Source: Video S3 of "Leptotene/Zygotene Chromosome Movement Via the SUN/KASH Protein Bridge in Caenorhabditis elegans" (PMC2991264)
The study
The authors film GFP-tagged SUN-1, an inner nuclear envelope protein, in early meiotic prophase nuclei in the gonads of living adult C. elegans hermaphrodites mounted in levamisole. They track its bright aggregates, taken to mark where chromosome ends attach to the envelope, and compare genotypes.

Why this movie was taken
It is the SUN-domain mutant in the series. The worms carry SUN-1(G311V)::GFP, with a point mutation in the SUN domain, in the sun-1(ok1282) deletion background. The mutation was reported earlier to disturb binding to ZYG-12, the outer partner that links to the cytoskeleton. Greyscale signal is SUN-1(G311V)::GFP; chromatin is not stained. Three panels side by side show three independent enlarged nuclei. Frames are maximum projections of optical sections 1 µm apart. The methods give one stack every 5 s for 15 min, but the file has 90 frames, so the real time per movie frame is unsure. No clock is printed. Scale bar 2 µm.

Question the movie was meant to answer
How do the SUN-1 aggregates behave over time in nuclei with this SUN-domain mutation?

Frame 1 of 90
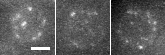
These are three early meiotic prophase nuclei, in which chromosomes must find their homologous partners. SUN-1 spans the inner nuclear membrane, and its SUN domain reaches into the space between the membranes to bind the KASH protein ZYG-12 in the outer membrane. In wild-type worms, ZYG-12 engages dynein and microtubules, and SUN-1 concentrates where one end of each chromosome, the pairing centre, attaches. Cytoplasmic force can then drag chromosome ends along the envelope, so that aggregates meet, merge and separate. G311V disturbs the SUN-1–ZYG-12 link, so the movie tests what attachment sites do when that coupling is impaired.

The mutant protein still reaches the envelope and gathers into foci, so aggregation does not require a fully normal SUN domain. The foci lie mostly around the nuclear rim, at several separate sites in the left and right nuclei, while the middle nucleus has one strong focus and fainter patches. The bright focus inside the left nucleus's outline probably sits on its upper or lower surface, flattened inward by projection; up close it looks double, perhaps two neighbouring attachment sites. Without a chromatin stain, foci cannot be assigned to particular chromosomes. The scattered arrangement fits unclustered ends, but one frame cannot show whether they move.

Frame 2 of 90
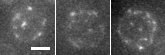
The chromosome attachment sites hold their places over this step. In all three nuclei the brightest SUN-1(G311V) foci stay where they were relative to their neighbours, and none clearly meets, merges or splits. That fits weak force transmission through the impaired ZYG-12 link. However, one short interval of uncertain length cannot distinguish immobile ends from slow ones, or from mobile ends that happened to pause.

The right nucleus now shows a more continuous rim with fainter patches between its foci, and the middle nucleus's outline is also easier to trace. Some mutant SUN-1 therefore probably lies in the envelope outside the main aggregates. Because many faint patches emerge at once without the bright foci moving, a change in focus or image noise explains this better than sudden recruitment.

The double focus in the left nucleus now reads as one short bar at the same site. This is within resolution and noise, so my earlier suggestion of two attachment sites is unproven, and the change is not evidence of fusion.

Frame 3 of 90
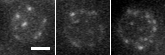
The brightest attachment sites again keep their places, so a second interval passes without a chromosome end clearly travelling along the envelope. In the left nucleus, the top and interior foci stay put, as do the strongest foci of the other two nuclei. This adds to the case for weak pulling through the impaired ZYG-12 link, although slow or paused ends remain possible.

What varies is how SUN-1(G311V) appears within sites. On the left nucleus's lower-right flank, a focus with a faint tail now reads as two neighbouring spots, while a diffuse patch on its upper flank looks like one compact focus. The first could pass for an aggregate splitting, but two spots about 0.75 µm apart were already distinct there at the start, so this is a pair of close sites that blurred and became resolved again. Faint interior spots in the middle and right nuclei dim as the background also falls. Slight focus change or noise could explain this, so it is not evidence that aggregates disassembled.

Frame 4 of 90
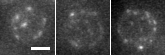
The attachment sites stay put for a third interval: the strongest SUN-1(G311V) foci in all three nuclei keep their positions and spacing, with no clear travel, meeting or separation. On the left nucleus's lower-right flank, the two neighbouring spots remain about 0.6–0.7 µm apart, with fainter signal between them. An aggregate being pulled apart would probably have kept widening, and the two were already distinct at the start, so these are most likely two close, stationary sites.

Brightness changes without displacement. The lowest focus of the right nucleus brightens and sharpens in place, and its upper-flank patch resolves into two spots, while a faint patch beneath the middle nucleus's main focus fades. Local SUN-1 gain or loss could do this, but similar flicker in earlier frames makes focus or noise likelier. Sites are thus holding position, as expected if little cytoskeletal force reaches them, but this stretch is still too short to rule out rare movements.

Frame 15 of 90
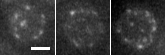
Over this longer interval, most attachment sites jiggle around fixed places instead of travelling, with no clear fusion or exchange of neighbours. In the left nucleus, the top, upper-flank and interior foci shift together by about 0.15–0.25 µm, while a lower-right focus shifts slightly the other way. That pattern points to a small turn of the whole nucleus, by roughly 4°, not ends pulled independently along its envelope.

The left nucleus's upper-right rim focus is the exception. It creeps about 0.4 µm along the rim toward the top focus, roughly 0.2 µm more than the turn explains, and draws away from fainter signal further down the flank. Weak residual force or slow diffusion could do this. In wild-type worms, aggregates roam over large arcs and often fuse and split [PMC3649994], so the persistence of the other sites strengthens the case for poor force transmission to ZYG-12.

The left interior aggregate changes from a bar to a rounder, unevenly two-lobed patch, but its shape fluctuates throughout, so this does not establish splitting. Faint interior sites in the right nucleus brighten essentially in place, probably through focus or noise, although local SUN-1 accumulation cannot be excluded.

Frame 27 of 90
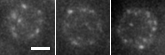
Nearly all attachment sites remain immobile relative to one another, while whole nuclei shift. In the left nucleus most SUN-1(G311V) foci, interior and rim alike, drift gradually by roughly 0.3–0.5 µm in nearly the same direction; the middle nucleus shifts less, and the right nucleus's main foci barely move. Ends pulled separately by dynein should change neighbours, whereas shared drift probably reflects movement of the nucleus or gonad. The left nucleus's upper-right rim focus again goes its own way: it gains about 0.3 µm beyond this drift, still along the rim toward the top focus. The nucleus hardly turns now, so turning cannot explain it; weak residual pulling or slow, biased-looking diffusion could.

The left interior aggregate goes from two-lobed to mostly compact, but it broadens again along the way, so coalescence is unproven. On the right nucleus's flank, a patch resolves into two spots about 0.5 µm apart that persist. This could be a slight separation of neighbouring sites, although they were already partly distinguishable. None of these changes resembles the long excursions and mergers known in wild type, which supports weak coupling through ZYG-12.

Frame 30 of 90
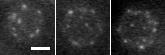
The main attachment sites still hold their places in all three nuclei, with no clear meeting or merging. The left nucleus's shared drift has nearly stopped, yet its foci keep the same arrangement, as expected if that drift came from the nucleus or gonad, not from pulling on individual chromosome ends.

The right nucleus offers one candidate for faster movement: a focus on its lower-right flank vanishes within one frame, and a spot about 0.7 µm further down the flank sharpens, then blurs. An end could have jumped, but diffuse SUN-1(G311V) already lay there, so one site fading while another becomes visible is likelier.

A faint interior spot in that nucleus appears, peaks and dims without travelling, while interior and left-flank spots in the middle nucleus brighten where faint signal already existed. Focus or noise probably explains this, though local SUN-1 exchange is possible. The pattern still favours poor force transmission through ZYG-12.

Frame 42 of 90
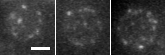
The attachment sites remain tethered to their own patches of envelope: every strong SUN-1(G311V) focus can be followed through, shifting about 0.2 µm or less, with no clear merger or exchange of neighbours. In the left nucleus the top and interior foci barely move, so its earlier drift has stopped, and the upper-right focus pauses too. In the middle nucleus the main and central foci shift slightly the same way, which suggests small nuclear movement rather than an end being pulled.

Fading sites return where they were. Foci at the top of the right nucleus dim, then reappear in place. On the left nucleus's lower rim, the two foci on the right side stay resolved, about 0.75–0.9 µm apart, while one of a fainter pair on the left side dims and recovers in place. That favours focus or noise over disassembly, though SUN-1 turnover at a fixed site remains possible. The left interior aggregate also keeps changing shape without shedding a travelling piece. Residual jiggling probably reflects thermal motion or weak remaining forces, and the impaired ZYG-12 link still best explains the missing long excursions.

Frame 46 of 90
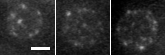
The attachment sites still jiggle in place without travelling. The strong SUN-1(G311V) foci of all three nuclei shift by only about 0.1–0.15 µm, and none clearly meets, merges or leaves its neighbours. The lack of sustained travel continues to fit poor transmission of cytoskeletal force through the impaired ZYG-12 link, although slow movement remains possible.

The right nucleus's flank changes most, but without directed motion. Its two outer foci stay about 0.7 µm apart, while the patch just inside the upper one blurs, reappears as a spot and fades again. Nearer the bottom, one of two neighbouring foci looks double, then single, then elongated, so it has not stably split. The left nucleus's upper-flank patch likewise tightens at its existing site, and a faint spot on the opposite rim comes and goes. Focus or noise probably explains this flicker; small rearrangements of SUN-1 within fixed aggregates cannot be excluded.

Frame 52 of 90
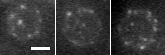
The attachment sites still jiggle in place: the strong SUN-1(G311V) foci shift by about 0.2 µm or less, and none clearly travels or changes neighbours. The left interior aggregate turns from a slanted bar to two-lobed, compact and elongated again without shedding a piece, so it is probably one fluctuating patch or two unresolved sites, not repeated splitting and fusion.

On that nucleus's lower-right rim, two foci blur into an arc and then partly separate, again without lasting fusion. The right nucleus's outer flank foci waver between about 0.7 and 0.8 µm apart and reach 0.9 µm in the last two frames. The widening is uneven and small, so it looks more like jiggling than one end being pulled steadily away.

The middle nucleus's lower focus spreads into a faint rim arc as its outline sharpens. SUN-1 could be dispersing along the envelope, but a focus change is likelier. Without the sustained travel known in wild type, weak force transmission through ZYG-12 remains the best explanation.

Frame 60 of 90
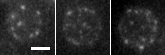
The attachment sites still wobble around fixed places, with no clear merger, split or exchange of neighbours. The closest thing to an encounter is on the left nucleus's lower-right rim: two SUN-1(G311V) foci go from about 0.9 to 0.6 µm apart, but the gap narrows, reopens and narrows again on the way, so this is back-and-forth jiggling rather than sustained pulling. The slight widening between the right nucleus's outer flank foci likewise reverses.

The left interior aggregate creeps about 0.2 µm over several frames. Its upper-right rim focus shifts slightly the same way while the top focus hardly moves, so slight turning of the nucleus or slow local diffusion could explain it.

That aggregate dims as some rim foci sharpen, and the middle nucleus's main focus weakens as existing faint sites brighten. A focus change is likelier than SUN-1 passing between sites, though local exchange remains possible. Small reversible motion without long runs is what poor ZYG-12 coupling would probably leave.

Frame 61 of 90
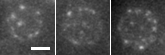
The attachment sites hold their places again, and the closest encounter so far has not become a merger. On the left nucleus's lower-right rim, the two SUN-1(G311V) foci that had narrowed their gap stay separate at about 0.65–0.7 µm. Two ends being drawn together would probably have kept closing, so this fits the back-and-forth jiggling expected when little force passes through ZYG-12.

The middle nucleus's main focus, which had weakened, is strong again at the same site while interior spots fade. That recovery supports a change in focus or noise over lasting loss of SUN-1, although quick local exchange remains possible. In the right nucleus, the lowest focus and a flank focus likewise sharpen in place, while a lower-right focus blurs into diffuse signal.

Background rises in all three independent nuclei at once, so the overall brightening is probably an intensity-scaling effect, not new SUN-1 at the envelope.

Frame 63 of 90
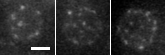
The attachment sites keep their places, and the closest pair again fails to merge. On the left nucleus's lower-right rim, the two SUN-1(G311V) foci stay about 0.7 µm apart, then one smears into a faint streak while its neighbour remains compact. The streak still occupies the old site, so this looks like blurring, not an end being pulled away or joining its neighbour.

In the right nucleus, an interior spot appears for one frame about 0.8 µm from another that dims and then recovers. That could pass for an end jumping out and back, but faint signal persists at the original site, so independent flicker is likelier. The left nucleus's upper-right focus also fades and returns in place, and the middle nucleus's central spot sharpens where signal already lay.

Background falls in all three nuclei together, supporting the earlier scaling explanation. Fixed sites without runs still fit weak force transmission through ZYG-12.

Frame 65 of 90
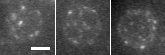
The attachment sites remain in place, and the smeared site on the left nucleus's lower-right rim now settles the earlier question: the streak condenses into a compact SUN-1(G311V) focus at its old position, supporting blurring over an end being pulled away. Its neighbour looks briefly two-lobed, then bent, while the gap goes from about 0.7 to 0.6 µm, within its earlier back-and-forth range. The two sites have neither fused nor separated for good.

The left interior aggregate brightens and tightens into a short slanted bar, a shape it has taken before, so this is not new coalescence. In the right nucleus, the strong upper-right focus dissolves into a diffuse patch, while an interior spot nearly vanishes and faintly returns in place. The middle nucleus's central spot also fades into streaky signal. Local SUN-1 dispersal is possible, but focus or noise is likelier, especially as the background rises again in all three panels. Reversible flicker without travel still fits weak ZYG-12 coupling.

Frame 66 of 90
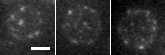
The attachment sites stay in place, and several that had blurred recover where they were, which argues against lasting SUN-1(G311V) dispersal. The right nucleus's upper-right patch condenses again into a focus at its old position, and the middle nucleus's central spot sharpens out of the streaky signal. The left nucleus's upper-flank patch likewise tightens within its existing site.

On the left nucleus's lower-right rim, the bent focus becomes one slanted patch while its neighbour broadens. Their gap reopens slightly, from about 0.65 to 0.75 µm, so the two sites remain separate and still only jiggle. The interior aggregate loosens from a bar into an uneven, two-lobed patch, as it has done before, so it has not stably split.

The top focus of the left nucleus and the lowest of the right shift by only about 0.15 µm, and the background falls again in all three panels. Reversible flicker without runs continues to fit weak force transmission through ZYG-12.

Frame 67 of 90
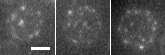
The attachment sites again hold their places, with no clear merger, split or long run in any nucleus. On the left nucleus's lower-right rim, the two SUN-1(G311V) foci dim and become ragged, but remain separate at about 0.7 µm, within their earlier back-and-forth range. The small shift is jiggling, not one end being drawn toward the other.

Sites change clarity in opposite directions. The left nucleus's upper-flank focus spreads into a diffuse patch and the middle nucleus's central spot blurs, while a left-flank spot in the middle nucleus and foci along the right nucleus's top and left rim sharpen, mostly where faint signal already lay. SUN-1 could be exchanging locally, but the background rises in all three panels, so noise, scaling or focus is likelier.

The right nucleus's lowest focus and the middle nucleus's main focus barely move, which still fits weak force transmission through ZYG-12.

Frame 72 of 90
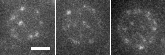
Most attachment sites still jiggle in place, with no merger or split, but the left nucleus's upper-right focus has started to creep again. It moves about 0.2 µm along the rim toward the top focus, while the foci around it shift by less than 0.1 µm relative to each other and the nucleus does not turn. Weak residual force or local diffusion could produce this; it is still far short of a wild-type run. On that nucleus's lower-right rim, the two SUN-1(G311V) foci brighten again where they were and stay about 0.65–0.75 µm apart, so their earlier dimming was not loss of a site. The interior aggregate goes from compact to two-lobed to a bent patch without shedding a piece.

The middle nucleus shows a small, coordinated shift: its main, top and central foci creep about 0.1–0.25 µm in roughly the same direction, while fainter lower signal seems to shift the other way. A slight turn of the nucleus, by two or three degrees, would do this better than pulling on single ends, but the lower signal is too diffuse to be sure.

In the right nucleus, the upper and left rim foci blur while the outer flank pair and lowest focus hold position. Graininess also changes between frames, so fine shape changes are unreliable. Poor force transmission through ZYG-12 remains the best fit.

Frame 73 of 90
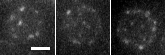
The attachment sites hold their places over this single step, with no run, merger or split. The small coordinated creep of the middle nucleus does not visibly continue: its main SUN-1(G311V) focus moves by less than 0.1 µm, while its top, central and left-flank spots dim in place. The earlier shift therefore looks like a brief, slight turn of the nucleus, not the start of sustained pulling.

On the left nucleus's lower-right rim, one focus broadens toward its neighbour, but their centres stay about 0.7 µm apart, so they have not begun to fuse. In the right nucleus, the blurred upper-left rim focus sharpens again where it was, arguing against lasting dispersal, while the upper-right one spreads into a hollow-looking patch that is too small and noisy to read as real structure. The background falls in all three panels, so the general dimming is not SUN-1 loss. Persistent sites without travel still fit weak force transmission through ZYG-12.

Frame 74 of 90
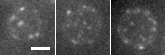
Most attachment sites stay where they were, and several that had dimmed or blurred recover in place. In the middle nucleus, the top, central and left-flank SUN-1(G311V) spots reappear at their old positions while the main focus barely moves, so their dimming was not lasting loss of SUN-1, and the nucleus's small turn has not resumed.

The left nucleus's upper-right focus is the one site that may still be moving. It dims and spreads, and its centre lies about 0.1 µm closer to the top focus, the direction in which it has been creeping; one such step is near the limit of what can be trusted. On the lower-right rim, the focus that had broadened toward its neighbour is compact again, with the pair still about 0.7 µm apart, so the broadening was not the start of fusion. The right nucleus's hollow-looking patch also becomes a small, solid focus at nearly the same site, which supports reading the hollow as noise, while its lowest focus and outer flank pair hold position.

Background rises in all three panels, so the general brightening is not SUN-1 recruitment. Sites that flicker but rarely travel still fit weak force transmission through ZYG-12.

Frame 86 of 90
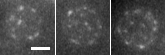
Nearly all attachment sites remain confined to their neighbourhoods over this longer interval, and much of the slight motion is again shared. In the middle nucleus the main, top, central and left-flank SUN-1(G311V) foci creep about 0.15–0.2 µm in roughly the same direction. In the left nucleus the top and interior foci also shift together by about 0.15 µm, which whole-nucleus movement explains better than separate pulling on chromosome ends.

Two foci move on their own. The left nucleus's upper-right focus shifts about 0.25–0.3 µm, of which roughly 0.2 µm is beyond the shared motion. It continues along the rim in its earlier direction and has now closed to about 1.3 µm from the top focus. The right nucleus's lower-left rim focus slides about 0.2 µm along the rim, then holds some 1.6 µm from the lowest focus, while the outer flank pair holds position. Local diffusion or weak residual force could produce such steps.

The left interior aggregate again passes through compact and two-lobed shapes without shedding a travelling piece. With no mergers and only slow, short creep, weak ZYG-12 coupling still fits best.

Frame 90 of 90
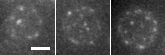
The attachment sites finish the movie still confined to their neighbourhoods. The middle nucleus comes closest to an apparent split, when a second SUN-1(G311V) spot brightens beside the central focus in the last frame. It is not new: the same spot was already separate and sometimes as bright as the central one earlier, and the two stay about 0.5–0.6 µm apart. An existing site therefore became clear again. Both shift only about 0.1 µm in the same direction, which suggests shared drift.

On the left nucleus's lower-right rim, the long-watched pair dims but stays about 0.75 µm apart, never having lastingly fused. The upper-right focus is faint and stops near where it was, about 1.35 µm from the top focus, compared with 2 µm at the start. In the right nucleus, an interior focus brightens and the upper-right patch condenses, both in place, while the outer flank pair stays 0.7–0.8 µm apart.

Across all three nuclei, G311V thus leaves aggregates that persist and jiggle. Only one clearly creeps, slowly, and none makes a fast run or merges. Impaired coupling through ZYG-12 to dynein probably explains this, though force itself is not seen here, and the uncertain frame interval prevents giving speeds.

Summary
SUN-1 in the inner nuclear membrane normally binds ZYG-12 in the outer one, letting cytoskeletal motors drag chromosome ends along the envelope so that partners can meet. G311V impairs that link. From frame 1 the mutant protein still reaches the envelope and forms several foci per nucleus. Through frame 90 the main foci stay in their neighbourhoods: the right nucleus's lowest and interior foci end within 0.1 µm of where they began. The left nucleus turns slightly by frame 15 and its foci then drift largely together by frame 27, probably by nuclear or gonad movement. Its upper-right focus is the clear exception. It can be followed throughout, creeping along the rim in frames 1–27, nearly pausing to frame 67, then creeping again to frame 86. It covers roughly 1 µm beyond the nucleus's own motion and closes from 2 to about 1.35 µm from the top focus without reaching it. The lower-right pair narrows around frame 60 but remains separate at frames 67 and 90. Times are frame numbers because the interval is uncertain: 90 frames would span 7.5 minutes at 5 s, or 15 minutes at 10 s.

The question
SUN-1(G311V) aggregates persist, jiggle by a few tenths of a micrometre and flicker in place; one creeps slowly, and none shows a fast run or a lasting merger or split. The movie answers this clearly as a description of these three nuclei. Frames 1, 27, 60 and 90 show the retained arrangement, frames 60–67 the closest near-encounter, and frame 90 an apparent split better explained by an existing site becoming clear again. The contrast with wild type is large: in the study's movie of normal SUN-1::GFP in the same deletion background, aggregates stretch and rearrange between successive frames. Pattern similarity ten frames apart is only about 0.35–0.57 there, against 0.80–0.85 here. Other work tracked the same mutation and found average arcs of 26°, against 90° in wild type, and a similar loss of movement after dynein knockdown [PMC3649994]. Limits remain: three nuclei, an uncertain interval, and projection that hides movement in depth. The movie does not show why; weak coupling through ZYG-12 is the likely cause, inferred from other work.

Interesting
1. The right nucleus shows roughly ten or more foci at frame 27, whereas wild-type nuclei typically have two to four large aggregates [PMC3649994]. Hermaphrodites have twelve chromosomes, so many ends could be attached separately and unpaired. Confidence in the number is low, since faint spots are hard to count. Three-dimensional counts with pairing-centre proteins HIM-8 and ZIM-1/2/3 would test it.

2. Some sites stay brighter than most others, such as the middle nucleus's main focus and the right nucleus's lowest one. They might hold more SUN-1, a particular chromosome or two ends together. Their persistence is fairly sure, the cause is not. HIM-8 labelling would identify X, and photobleaching single foci would measure SUN-1 exchange.

3. The left nucleus's upper-right focus creeps the same way in two separate bouts while its neighbours stay put. The movement is fairly sure; its cause is not. Residual pulling through a link that is weakened but not lost, or slow diffusion along the envelope, could do it. Faster three-dimensional tracking, corrected for nuclear motion, with and without dynein or microtubules, would distinguish these.

